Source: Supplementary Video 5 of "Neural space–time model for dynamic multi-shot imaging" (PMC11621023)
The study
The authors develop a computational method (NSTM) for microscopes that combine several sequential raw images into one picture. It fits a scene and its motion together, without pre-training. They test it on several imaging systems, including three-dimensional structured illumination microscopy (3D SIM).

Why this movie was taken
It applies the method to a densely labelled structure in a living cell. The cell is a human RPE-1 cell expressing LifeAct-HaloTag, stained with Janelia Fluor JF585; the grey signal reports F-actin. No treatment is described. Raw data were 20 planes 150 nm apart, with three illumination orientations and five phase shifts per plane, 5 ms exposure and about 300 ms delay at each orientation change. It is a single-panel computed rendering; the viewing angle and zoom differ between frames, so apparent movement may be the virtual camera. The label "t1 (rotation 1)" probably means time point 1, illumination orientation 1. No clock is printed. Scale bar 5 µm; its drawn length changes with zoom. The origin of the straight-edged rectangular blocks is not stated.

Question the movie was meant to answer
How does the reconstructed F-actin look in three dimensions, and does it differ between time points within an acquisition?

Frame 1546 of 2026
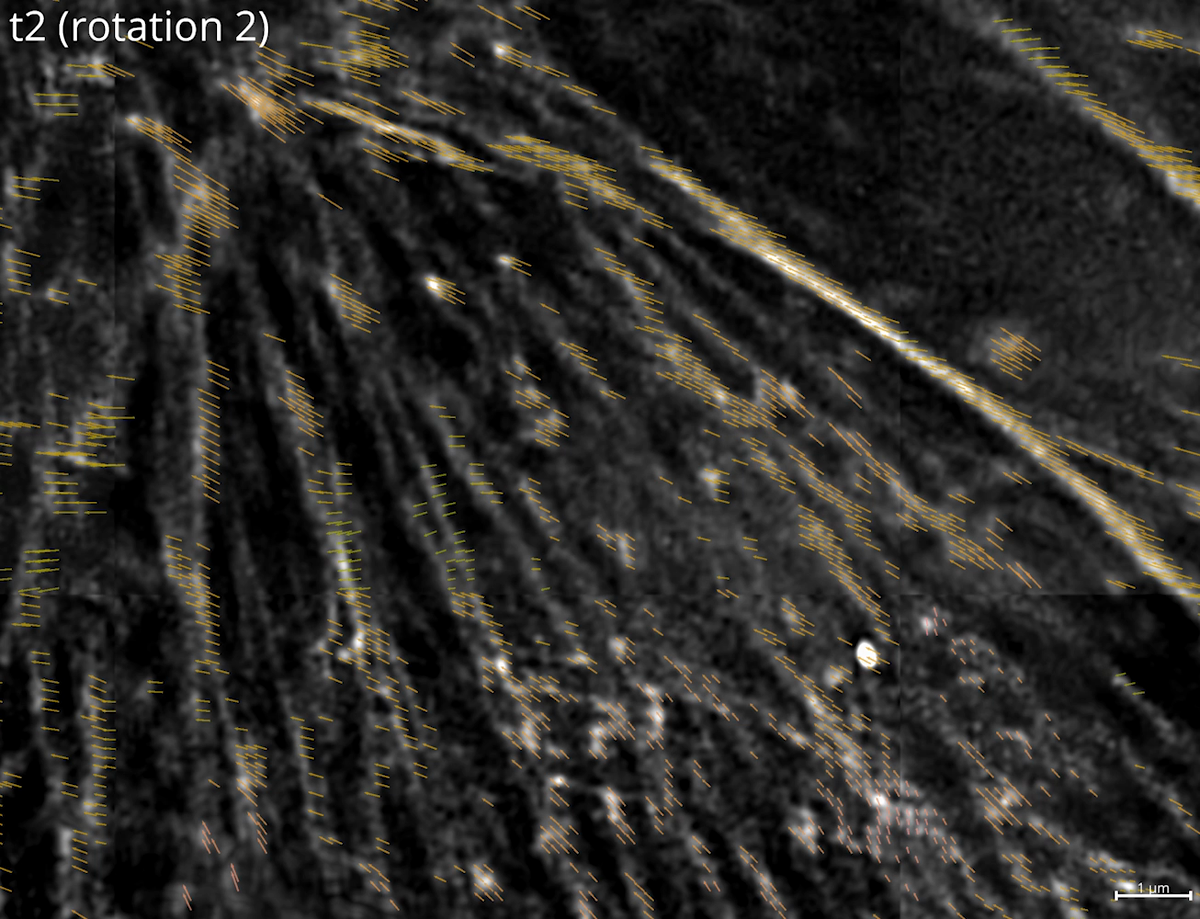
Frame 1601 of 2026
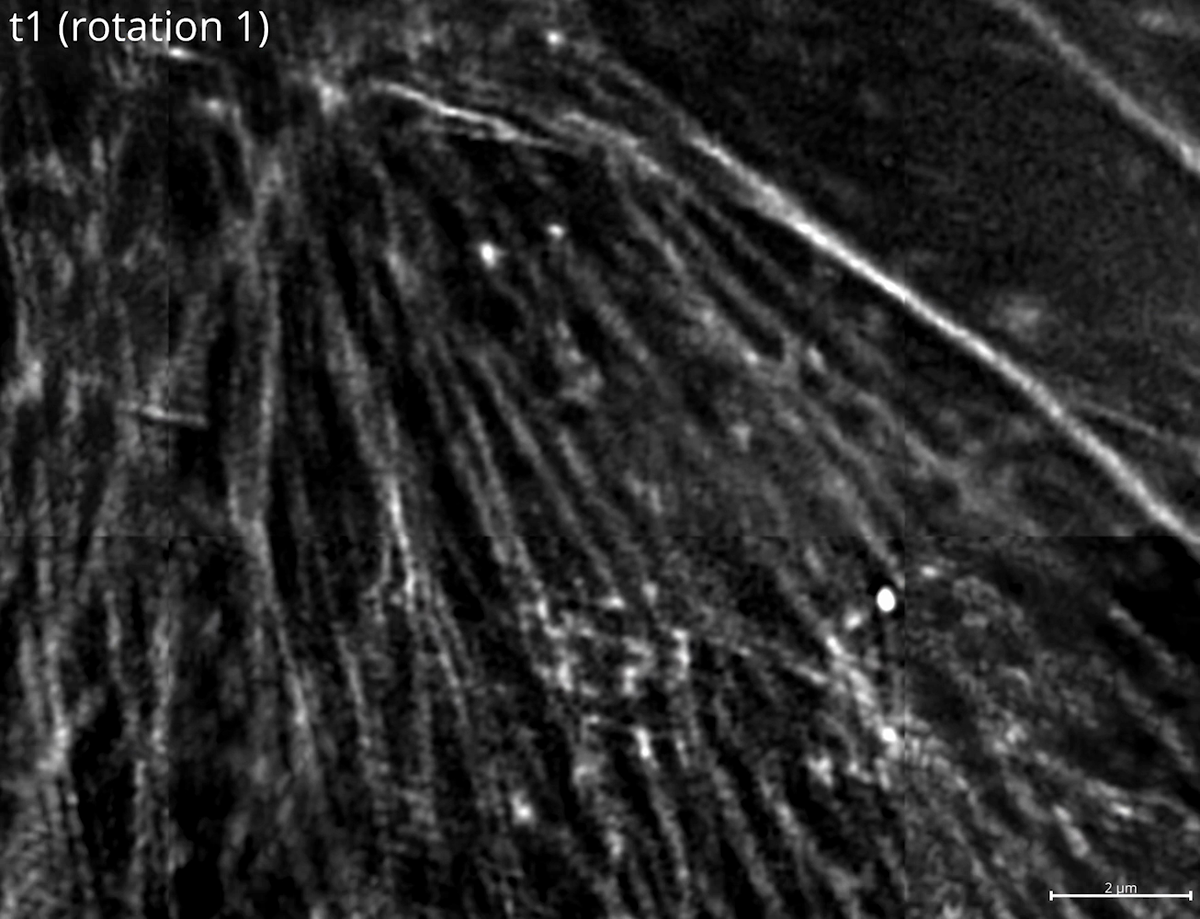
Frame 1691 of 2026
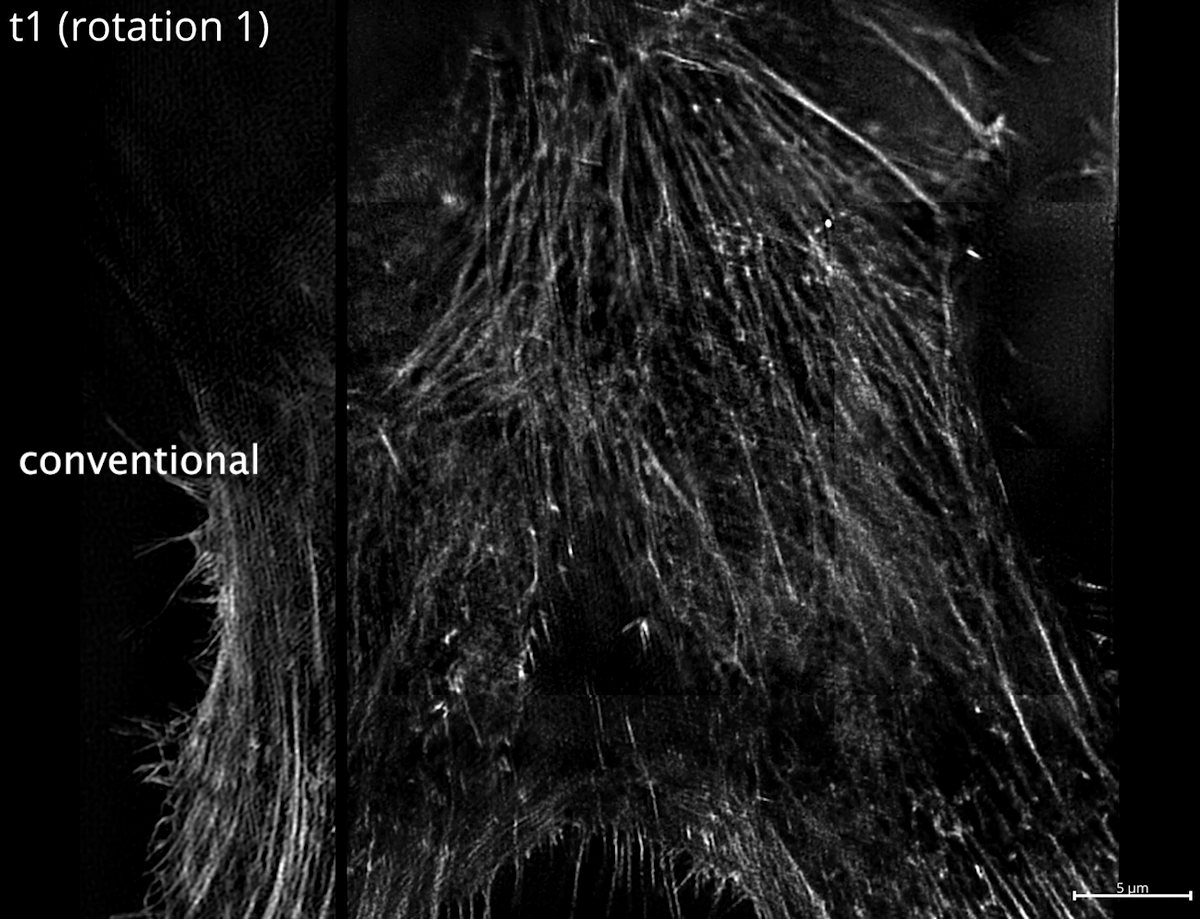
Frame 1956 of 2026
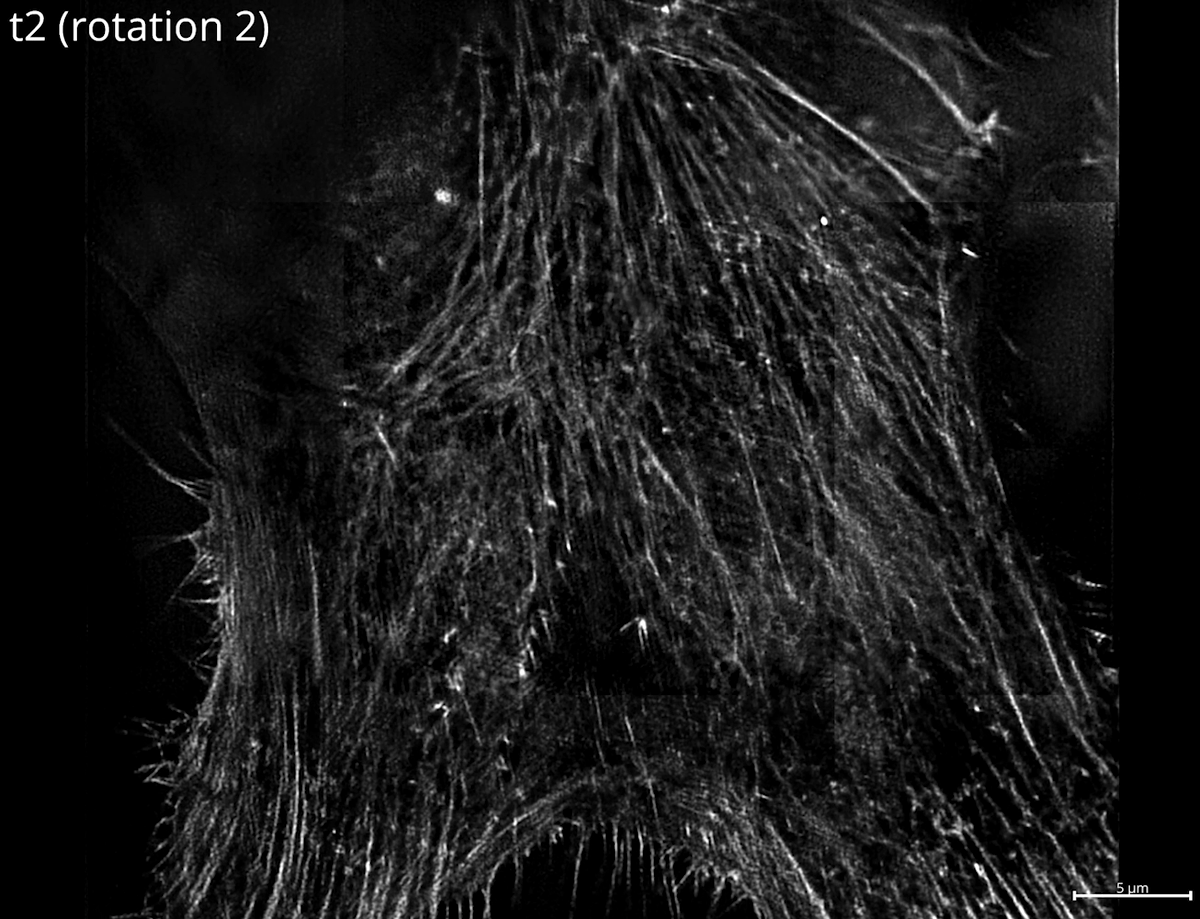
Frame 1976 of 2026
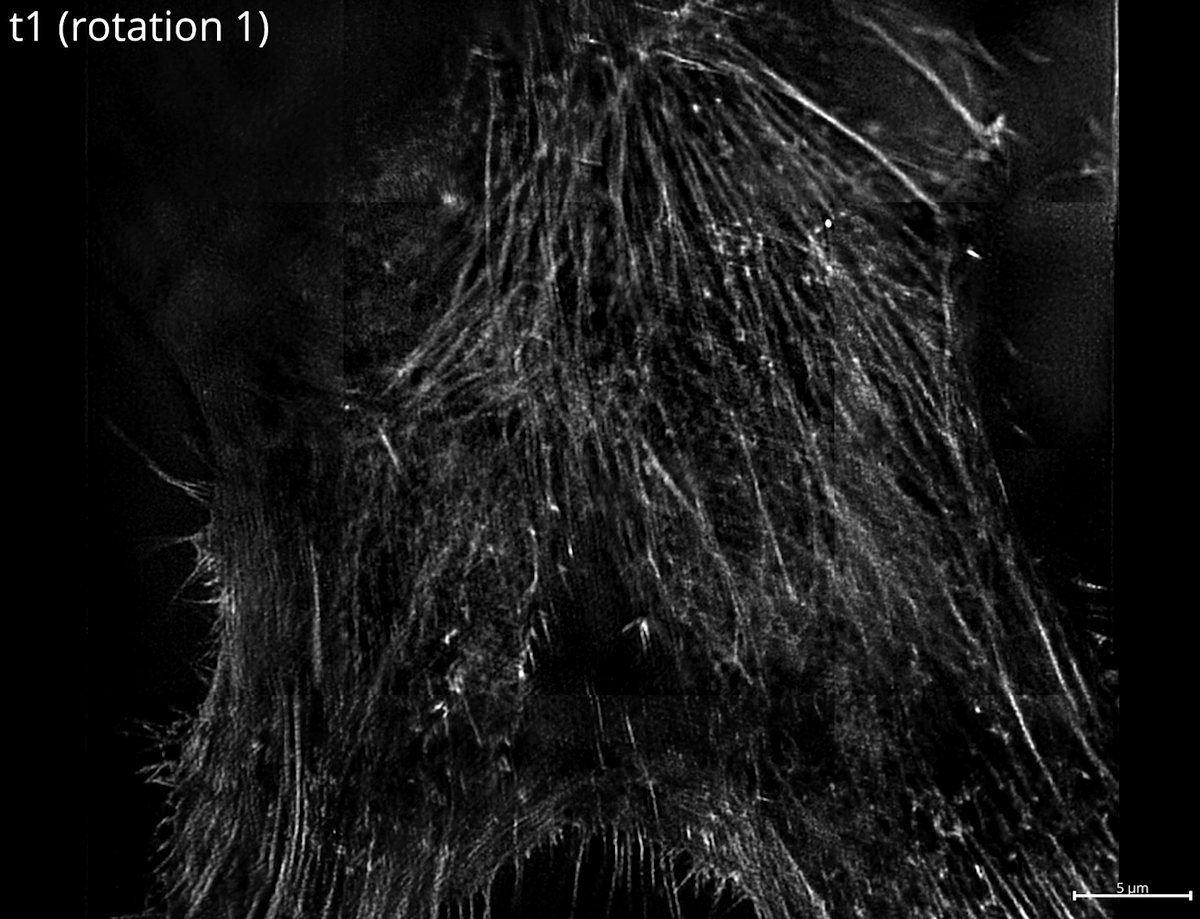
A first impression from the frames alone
The fan slides sideways past a nearly stationary flank. Seen: in the fixed view, the fan focus moves about 0.5 µm by t3 and the bright spot across the fan less, while the flank moves at most about 0.1 µm. The gradient is smooth, about 1.2% shear over the cell. The conventional reconstruction blurs the fan but not the flank, which agrees without using fitted motion. Known: rigid drift gives equal displacement, and rigid rotation gives a matching cross-gradient that was not found. Inference: the cell may be strained as a sheet between weakly and strongly held regions, so the fan could be the less firmly anchored part even though its bundles converge there. Uneven depth motion or patch-wise fitting could contribute.

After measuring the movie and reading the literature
One end of a cell shifts sideways
In the one living human cell filmed, the end where a fan of actin bundles converges shifted roughly 0.7-0.8 micrometres, mostly sideways, in about 22 seconds while the tracked parts of the opposite end and left margin moved only about 0.1-0.2 micrometres, so the actin was deformed and did not simply drift; why it moved is untested.

What is missing comes first. The movie holds one actin cell, with no substrate bead, no adhesion marker and no separate raw stacks. The cause of any movement therefore cannot be tested here, and nothing below extends beyond this cell.

The sideways movement itself holds up. With a fixed camera, the fan's focus moves 0.79 µm up and left between the first and third time; the left bundles and margin move 0.11-0.15 µm and the lower arc 0.16 µm. Sideways shift changes by 1.62% along the cell (95% range 1.20-1.97), while the opposite gradient is 0.03%. A drifting or rotating stage cannot give that.

The reconstruction method fits motion itself, in visible blocks, so it might have made the pattern. The conventional image fits no motion. Its features lie within 2 px of the sideways position expected for an average of the three times in 162 of 176 windows, and its gradient is 0.74% where 0.85% is expected. Inside blocks, away from the seams, the six upper blocks all show the gradient. The short-delay set repeats the sideways pattern (r 0.92), though it comes from the same cell and shares some raw data.

Several measurements went against a simple story. Vertical shifts agree poorly between the two reconstructions (r 0.21, at best 0.55) and between short and long delays (0.45). A slight lengthening seen in the fitted model is absent in the conventional image and is withdrawn. The gradient is strong in the upper half and weak or reversed in parts of the lower and left cell, so it is not smooth overall. The size ratio between sets is 2.9, not 4, so steady speed is not shown; estimates are 1.9-2.5 µm/min.

The first reader's framing needs narrowing. The fan does not slip past a flank. Shift declines along the fan, and a contact beyond its right side moves 0.72 µm as well. The left margin lags at equal height, but partly at a block seam. Weak anchoring remains only one possibility beside retraction, pulling by the neighbour and sliding attachments. The fan lies lower than the flank in the published zooms, so the known contrast of moving dorsal and immobile ventral actin fits poorly.

The paper pictures the contrast in Extended Data Fig. 6 but was not found to measure it. The nearest opened result is sliding rear adhesions on otherwise held stress fibres. What remains new is modest: one sideways, rather than lengthwise, example over seconds.

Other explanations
1. Rigid drift or rotation as full cause: <3%; bootstrap excludes equal and opposite gradients. A small uniform drift of about 0.05-0.2 µm, seen at the lower filopodia, may be added.
2. NSTM fitting artefact: for, visible seams, step near x=340, weak dy agreement, unreproduced lengthening; against, conventional dx gradient 0.74% vs 0.85% predicted. Main cause about 7%; local distortion likely.
3. Depth movement or tilt: for, upper-left blob changes brightness, weak dy; against, the 3D rendering of the volume repeats the dx pattern. About 7%.
4. Substrate or optical field distortion: for, the spindle outside the fan and the corner contact also move; against, glass should not shear (established knowledge); no bead test. About 5%.
5. Dorsal cables over fixed ventral fibres: Extended Data Fig. 6 puts the fan zoom at z 0.45 µm and the flank zoom at 0.90 µm; that z=0 is the coverslip side is inferred. About 5%.

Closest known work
Nearest opened: PMC8610420 (passages): stress fibres of migrating Drosophila follicle cells have stationary front adhesions and a terminal adhesion sliding with the trailing edge. Same: one end moves while the rest is held. Differs: movement along the fibre, adhesion marker, tissue, minutes. Left as new: only sideways movement across the bundles, over seconds, in one RPE-1 cell.
PMC9120458 (passages): moving dorsal cables and immobile ventral fibres held by adhesions. Same: unequal actin motion, anchoring. Differs: contrast by height.
PMC4714978 (passages): arcs flow and fuse; dorsal fibres elongate about 0.25 µm/min, about 8 times slower than here.
PMC3312244 (passages): review, stress fibre contraction retracts the trailing edge.
PMC11509677 (listing only), rear of migrating RPE1 cells; not opened.

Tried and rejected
Rigid drift or rotation. Seams as sole source (in-block gradients). A clean fan/flank slip line. Lengthening of the fan, withdrawn because the conventional image does not show it. Constant speed, not shown (2.9 not 4). Control: repeated t1 display in the short set gave a largest false shift of 1.1 px, larger than many lower-cell shifts, so those are read as 'small', not zero. Cable-middle tracking dropped, featureless along its length; far-right neighbour landmarks dropped, inconsistent. ER movie: no coherent field.

